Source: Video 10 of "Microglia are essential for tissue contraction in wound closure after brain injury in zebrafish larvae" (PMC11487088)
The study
The authors stab the optic tectum of living, anaesthetised zebrafish larvae (4 days old) with a fine metal pin, film the tissue over the following hours, and test what microglia, the resident immune cells of the brain, do in the response.

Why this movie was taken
It is a close-up of the injured tectum, made to look at the actin cytoskeleton alongside astrocytic processes. The larva is Tg(her4.3:GFP-F); Tg(beta-actin:utrophin-mCherry). Green is membrane-tethered GFP in the astrocytic processes of radial glia; red is mCherry on utrophin, an actin-binding protein that reports F-actin. The red marker is not specific to microglia, and no separate microglial marker is present. Single panel, confocal, 8 frames about 25 s apart; the printed clock (min:s) runs from 00:00 to 02:57. Time since injury is not stated for this movie. Scale bar 10 µm.

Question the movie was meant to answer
How are F-actin and astrocytic processes arranged relative to each other in the injured tectum, and does either change in position, shape or brightness over these three minutes?

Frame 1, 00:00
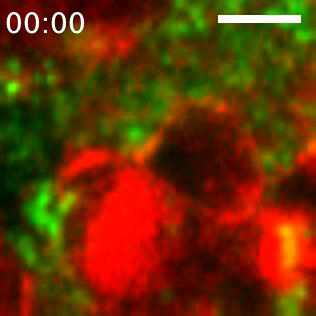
Radial glia do the work of astrocytes in the larval tectum: their fine, branching processes thread between neurons and through the neuropil, helping to hold the tissue together and regulate its environment. After a stab they and the resident microglia must deal with torn tissue, and actin is the machinery likely to matter, since its filaments stiffen the cell cortex, push out protrusions and, with myosin, generate pulling force. The movie asks whether actin-rich structures and glial processes are mechanically or spatially coupled over three minutes.

At the outset, membrane GFP shows the glial processes as a fine, patchy meshwork, probably neuropil cut in cross-section, with thicker strands beside the cell bodies. Utrophin is concentrated in a large body roughly 8 by 15 µm, with an arc of F-actin capping it, and in a second compact structure. The large body is filled almost evenly, so it may simply be a cell expressing much reporter. A rounded, utrophin-poor profile about 12 µm across has an F-actin rim, as expected of a cell cortex, though a fluid-filled space lined by neighbours is possible. Glia and F-actin overlap most inside the compact structure, where a GFP strip about 2 by 5 µm runs through the utrophin signal. Where the rim meets the large body, a bright glial spot also sits against F-actin. Overlap indicates close apposition but cannot prove contact, and this marker cannot say which cells are microglia. One frame cannot show force or movement.

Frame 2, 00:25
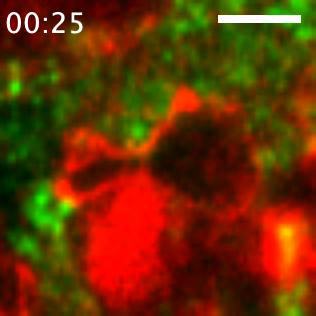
The actin-rich cell, or one pressed against it, rebuilds its edge within 25 s. The F-actin arc opens into a thin-walled loop around a utrophin-poor gap about 2 µm wide, joined to a band that follows the rounded profile's rim and ends in a new knob about 3 µm across. Change this fast fits Arp2/3-driven ruffling or process extension, as in motile microglia and other phagocytes. The loop could be a forming cup or vacuole, or membrane folded around a neighbour, but no uptake is visible. Movement through the focal plane could contribute, although the surrounding glial meshwork largely keeps its pattern.

The bright glial spot barely moves while F-actin now cradles it, so there is no sign of pulling yet. The loop's far end meets a small GFP-positive branch beside the thicker glial strand; the signals overlap at the branch's tip, and the branch looks shorter and rounder, while the strand itself keeps its shape. The rim I read as the rounded profile's own cortex may partly be this actin-rich process wrapping it.

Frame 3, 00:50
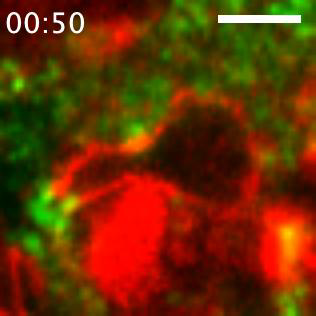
The F-actin-rich edge keeps remodelling, and filaments now gather where it meets the glia. The 3 µm knob is gone within 25 s, leaving only a thin rim, so it was probably a short-lived ruffle or bleb, or it left the focal plane. Meanwhile a patch about 3 µm wide brightens directly beneath the bright glial spot, with partial GFP overlap. Local actin assembly at a contact site would explain this, but so could the band tilting or folding.

The narrow neck between the loop and the rounded profile widens to roughly 3 µm, and the two utrophin-poor spaces now look continuous. This weakens my reading of the loop as a separate cup or vacuole: the F-actin may instead outline the cortex of one cell whose process reaches the thicker glial strand, where both arms now end against GFP.

Neither glial contact shifts appreciably, so actin is reorganising around glia that stay put, with no visible pulling.

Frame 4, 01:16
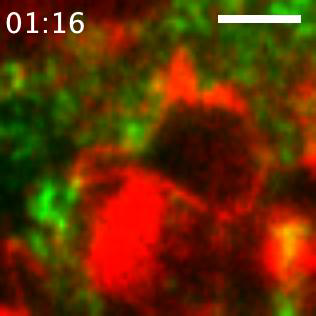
The actin-rich cell pushes out again where its knob had been, while withdrawing from the glial strand. A pointed F-actin protrusion now reaches about 5 µm past the old rim into the glial meshwork, from the same stretch of the rounded profile's rim that carried the knob at 00:25, beside a second thickened patch. Rapid branched-actin assembly probably drives this. The implied 12 µm/min matches the filopodia of zebrafish microglia but is about twice the speed of their thicker branches (PMC9674339), so with a base nearly 4 µm wide, a process swinging into focus may contribute.

The F-actin patch under the bright glial spot has largely gone while the spot stays put, so that contact was transient rather than a lasting anchor. On the opposite side, the two arms draw back 2-3 µm and the loop shrinks. The small GFP-positive branch at their end changes from a rounded blob into a rod, and its tip shifts about 2 µm with them, past the end of the main glial strand, which barely moves. This is the first hint of coupling and qualifies my view that the glia were stationary: pulling is possible, but glial movement or refocusing could look the same.

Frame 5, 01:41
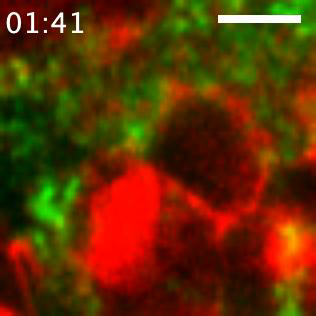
The actin-rich cell takes down both of its recent extensions while its glial neighbours stay put. The pointed protrusion into the glial meshwork is lost within 25 s, about 4 µm back to a thin, patchy rim, so it was an exploratory extension or one that left the focal plane. Fast turnover of branched actin would account for this. F-actin is now more prominent along the rounded profile's flank away from the glial spot, and a wedge about 2 µm wide forms at its base where several borders meet. Because the profile keeps its size, its rim looks like a persistent cortex on which actin is redistributed.

The loop's two arms fade to a dim haze beside the large body. The small glial branch they touched loses its F-actin overlap yet keeps nearly all of the roughly 2 µm displacement it gained at 01:16, relative to the main strand. If the actin pulled the branch, letting go brought no visible recoil, as though the branch had relaxed into its new shape or had lengthened by itself; a change of focus at 01:16 would also leave it looking this way. The bright glial spot holds its place, with only slight overlap beneath it.

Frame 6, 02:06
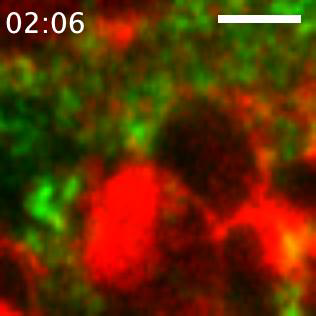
The compact actin-rich structure, quiet until now, becomes the most active element, sending a broad F-actin arm along the base of the rounded profile. Within 25 s the arm, 3-4 µm thick, covers about 6 µm to join the wedge seen at 01:41, arching over a small utrophin-poor space, while a shorter branch climbs the profile's flank. Branched-actin assembly could drive such spreading along neighbouring surfaces, but at roughly 14 µm/min, cytoplasm flowing into a process or a process tilting into focus probably contributes. This qualifies my attribution of the remodelling to one cell near the large body: a second cell may be involved, or both may be parts of one.

F-actin thins along the profile's upper rim and the large body's haze recedes. The GFP overlap inside the compact structure shifts only about 1 µm, away from the arm's advance, while the bright glial spot and thick strand hold position. The large actin change therefore does not visibly drag the glia with it.

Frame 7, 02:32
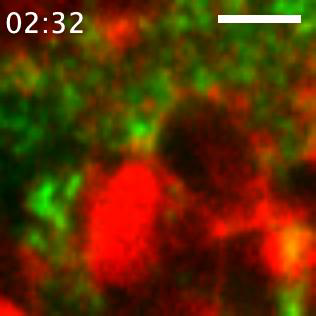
The compact actin-rich structure largely dismantles the arm it had just sent out, so that extension also lasted under a minute. Along the base of the rounded profile, F-actin thins from 3-4 µm to a dimmer strip about 2 µm thick, leaving brighter knots at both ends, and the utrophin-poor space beneath it widens. Filament disassembly or cytoplasm draining back would explain this. However, a faint F-actin haze now fills the profile's lower part and the rim blurs, so sloping cortex or a tilting process entering the focal plane probably contributes.

F-actin gathers again beneath the bright glial spot, where it had been sparse since 01:16, so this apposition comes and goes while the glia remain. Within the compact structure, the GFP overlap stays about 2.5 µm wide and 5 µm long. A glial process may lie against an actin-rich cell there, but because the beta-actin promoter is broadly active, this could also be F-actin inside the glia. The bright glial spot and thick strand hold position, so withdrawal, like extension, does not visibly pull them.

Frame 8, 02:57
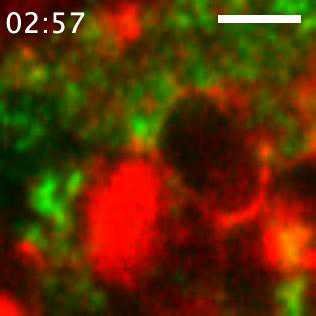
F-actin beside the rounded profile resolves from a broad, knotted strip into one smooth band about 1.5-2 µm thick, running roughly 10 µm around its base and flank. The band follows the profile's curve and is now more distinct from the compact actin-rich structure. Actin may have condensed into a cortex under tension, or a neighbour's thin process may be cupping the profile. However, the haze in its lower part partly clears as the rim sharpens, so a cortex now seen edge-on could look the same. This qualifies my 02:32 reading: some of the "dismantled" arm may have been this surface seen obliquely. The profile is not visibly enclosed or shrinking, so engulfment is not shown.

The GFP strip in the compact structure is dimmer and more diffuse than at the start, spreading to about 3 µm near its upper end. Its total signal has fallen by about a third, so the glial process is more likely leaving the focal plane than spreading. F-actin remains under the bright glial spot. The spot and thick strand keep their places within the slowly drifting tissue. Across three minutes, F-actin remodels repeatedly beside largely stationary glia, with one small branch displaced; close apposition is clear, but sustained pulling is not.

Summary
Radial glia serve as the larval tectum's astrocytes, and their GFP-labelled processes form a meshwork around actin-rich cells. Branched-actin assembly probably drives the rapid changes seen beside this meshwork, although shifts in focus may exaggerate them. At 00:25-00:50, an F-actin edge opens into a loop whose arms reach the thick glial strand and its small side branch, and F-actin gathers beneath the bright glial spot. By 01:16 a protrusion about 5 µm long enters the meshwork where a knob had stood at 00:25, while the arms shrink; both extensions are largely gone by 01:41. At 02:06 the compact structure appears to send out a broad arm, which thins by 02:32 and resolves by 02:57 into a smooth band along the profile's rim. The large utrophin-rich body and the profile persist throughout, although the body's section shortens from about 15 to 13 µm. The cells thus keep a stable overall layout while remodelling their edges within tens of seconds, at speeds comparable with zebrafish microglial filopodia (about 12 µm/min, PMC9674339). Their identities remain unknown, and neither engulfment nor wound closure is shown.

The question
The movie answers this partly. F-actin and glial processes are closely apposed at the thick strand and its side branch (00:25-00:50), beneath the bright spot (clearest at 00:50, again from 02:32) and within the compact structure throughout. F-actin clearly changes shape, position and local brightness (00:50, 01:16, 02:06, 02:57); diffuse utrophin signal in the neuropil stays steady, so bleaching does not explain these changes. The glia change less. The spot and main strand move about 1-1.6 µm, much as the whole field drifts. The exception is the strand's small branch, whose tip shifts about 2 µm relative to the strand in one step at 01:16, as the F-actin arms withdraw, then stays there after losing its F-actin overlap. GFP in the compact structure dims and blurs. Sustained pulling is not seen, and a single plane without a microglial marker cannot establish contact, force or which cell acts.

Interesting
1. The small glial branch shifts as the F-actin arms retreat between 00:50 and 01:16 and does not spring back once they part at 01:41. It could have been tugged and left slack, be remodelling itself, or have tilted into focus. The shift is fairly certain, its cause is not. Fast volumetric imaging with a microglial membrane marker, with and without local laser cutting of the actin arm, would test for pulling and recoil.

2. GFP overlap in the compact structure is present from the start and only widens from about 2 to 2.5 µm (about 3 µm near its upper end), while its total signal falls by about a third. The glial process may be leaving the focal plane; confidence is moderate that it is not simply spreading. Whether it lies against an actin-rich cell, is enclosed by it, or contains the F-actin itself is open. Cell-specific actin reporters and super-resolution or correlative electron microscopy could separate these.

3. The rounded profile keeps its size while F-actin on its rim is redistributed, ending as a thin band at 02:57. This could be its own cortex or a neighbour's cupping process. Confidence is low. Nuclear, membrane and microglial markers would identify it, and Arp2/3 or myosin inhibition would test what shapes the band.

